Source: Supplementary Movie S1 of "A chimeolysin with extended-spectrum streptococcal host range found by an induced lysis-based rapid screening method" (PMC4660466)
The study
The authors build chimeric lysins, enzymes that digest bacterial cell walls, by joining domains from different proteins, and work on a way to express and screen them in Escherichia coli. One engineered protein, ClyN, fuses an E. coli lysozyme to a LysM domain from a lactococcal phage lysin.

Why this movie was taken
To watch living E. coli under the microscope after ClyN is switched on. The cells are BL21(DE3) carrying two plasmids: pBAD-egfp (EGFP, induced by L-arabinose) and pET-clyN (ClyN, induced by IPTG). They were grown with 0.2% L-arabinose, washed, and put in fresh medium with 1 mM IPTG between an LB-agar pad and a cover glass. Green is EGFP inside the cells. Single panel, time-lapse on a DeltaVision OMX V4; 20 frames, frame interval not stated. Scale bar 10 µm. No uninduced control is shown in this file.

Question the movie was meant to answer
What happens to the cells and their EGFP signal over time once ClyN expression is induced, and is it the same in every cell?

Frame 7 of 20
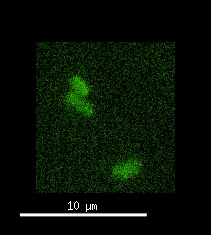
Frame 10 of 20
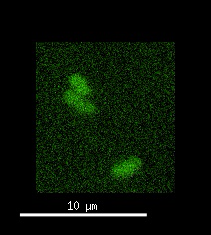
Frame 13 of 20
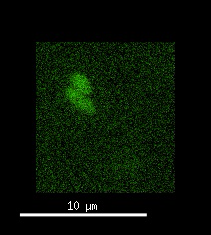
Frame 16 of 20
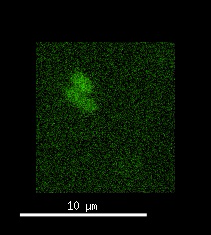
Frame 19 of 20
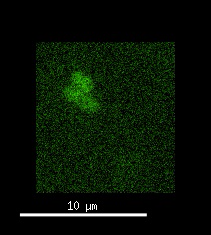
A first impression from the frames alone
The rod fails locally and lopsidedly: it bulges on one side of mid-cell and appears to kink before it empties. Seen: the rod is compact and bright at frame 11. At frame 12 its EGFP outline is hunched, with a broad half and a thinner, dimmer tail that points slightly away from the bulge. By frame 13 almost all signal is gone. The earlier comparison with Movie S2 also placed the bulge at mid-cell and along one half. Established: turgor pushes membrane out wherever peptidoglycan is weakest, and wall synthesis near mid-cell is a common bulge site under beta-lactams. Inference: an enzyme acting evenly along the wall might be expected to round the whole cell. A one-sided bulge with a bend away from it suggests a weak patch, perhaps where new septal wall exposes more substrate to the LysM or lysozyme domain. The kink is much less certain than the bulge, because it rests on one noisy frame.

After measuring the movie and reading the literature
Cell bulges on one side, then empties
One E. coli cell making a wall-cutting enzyme pushed out on one side near its middle, already about a quarter dimmer, and by the next frame had lost almost all its green protein and most of its visible outline.

The claim rests on one cell and one frame, and the tests that would explain it cannot be run here: many cells, a wall label, a catalytic mutant, an enzyme without LysM. Of two cells that lyse in this field, one was caught mid-lysis, and it bulges. Of the four lysing cells in the paper's images, it is the only one seen to bulge. One of the others, in Figure 1G at 8 min, is faded yet keeps its waisted outline. The bulge is therefore not shown to be how ClyN usually acts.

Within that cell the observation is sound. Movies S1 and S2 are two channels of one time series, as their drift matches step by step. In transmitted light the upper rim moves out by up to 0.23 µm at mid-cell and along the right half, while the ends do not, after 11 frames without change. In EGFP the midline turns from concave to convex, beyond 3,000 noise simulations. The neighbouring pair's brightness and outline stay steady.

The description needs correcting. The tail is thinner than the bulged half but not than it was before. Both halves dim, the unbulged one by no less. The kink exceeds noise in EGFP, but its lower side cannot be measured in transmitted light because a dark spot lies there. A quarter of the EGFP had already gone in the bulged frame, so it is unknown whether the bulge came before the leak.

I favour local wall failure under turgor in this cell (0.65). The main rival is ordinary rounding made lopsided by something on the lower flank, where the dark spot sits in all 20 frames (0.25). The bulge arises over a shallow dip that may be a waist or a bend, but that dip is close to the resolution limit. Septal wall, LysM and enzyme substrate are untested.

The paper says lysis mostly proceeds by deformation of the cell wall, pointing to Movie S2, without side or site. The nearest work is on lambda (PMC10865782): polar failure with holin, even rounding with a secreted endolysin, with occasional sidewall blebs and apolar inflation. It supports the reader's expectation that an evenly acting enzyme would round the cell. Bulging before lysis is well described for beta-lactams (PMC8372035). What remains new is only the position of one bulge under ClyN. It would be worth mapping bulges in many cells at a faster frame rate, with a wall label and an enzyme lacking LysM.

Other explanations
1. Early stage of ordinary rod-to-sphere rounding, made lopsided by something holding the lower flank. For: a dark spot lies on the lower flank in all 20 frames, fixed relative to the drifting field (within about 1 px in frames 1-11, moving 1-2 px and darkening after lysis); the lower right also moves outward. Against: the left half does not widen, and length shows no clear contraction (29.7, 27.0, 28.9 px at frames 10-12). 0.25 as the whole explanation; anchoring could also steer a local bulge. Not separable with one frame.
2. Escaping EGFP distorting the outline. For: EGFP has fallen. Against: the transmitted-light rim moves too. 0.04 as sole cause.
3. Noise, focus, drift or tilt. Against: simulations, stable pair, second channel. The simulations contain pixel noise only, so rotation of this one rod is not formally excluded. 0.06.
4. Bulge set by a concave flank or division waist. For: the upper rim has a shallow dip at mid-cell (about 0.25-0.75 px) in 10 of 11 earlier frames, and the EGFP midline is concave there. Against: the dip is near the resolution limit and one cell cannot show a preference. A sub-case of the best explanation, 0.15.

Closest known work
PMC10865782, opened, passages read: lambda lysis in E. coli. With holin, 34 of 40 cells rupture at a pole; in spanin mutants 39 of 44 begin to deform at a pole, and a figure legend also mentions 'apolar inflation'. A secreted endolysin without holin function rounds rods evenly. EDTA-treated cells can show small sidewall blebs (n = 15) alongside polar ones. Same: wall enzyme acting from within, site of failure in single cells. Differs: a lysozyme-LysM fusion without holin, one cell, a larger mid-cell and half-cell bulge on one flank.
PMC8372035, opened, passages read: cephalexin- or ampicillin-treated cells bulge through a wall defect, swell and lyse. Same sequence; the cause is blocked synthesis.
Left as new: only the place of the bulge under ClyN, in one cell. PMC9239132, PMC7312051 and PMC5295617 were seen as search results only. A search on ClyN found only the source paper.

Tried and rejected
A first noise model was too noisy (SD 28-45 versus measured 20-25); on it the frame-12 curvature lay within the 99.8% range at 70% brightness (-1.74 versus -2.3), and the properly scaled model replaced it. EGFP summed on a mid-field background went negative because the field is uneven; post-lysis frames were used instead. Lower halo tracking failed and the mid-cell lower rim locked onto the dark spot. Channels are offset by about 8 px, so only displacements were compared. Rim shifts without drift correction were larger than the corrected ones. Pair outline control: overlap 0.82-0.91 after frame 2, but the pair merges and splits in segmentation (solidity 0.76-0.95), so it is a weak control. Thinning of the left half: rejected. Precursor in the transmitted-light rim: none in 11 frames. Repeat in the upper-right cell: no intermediate frame.

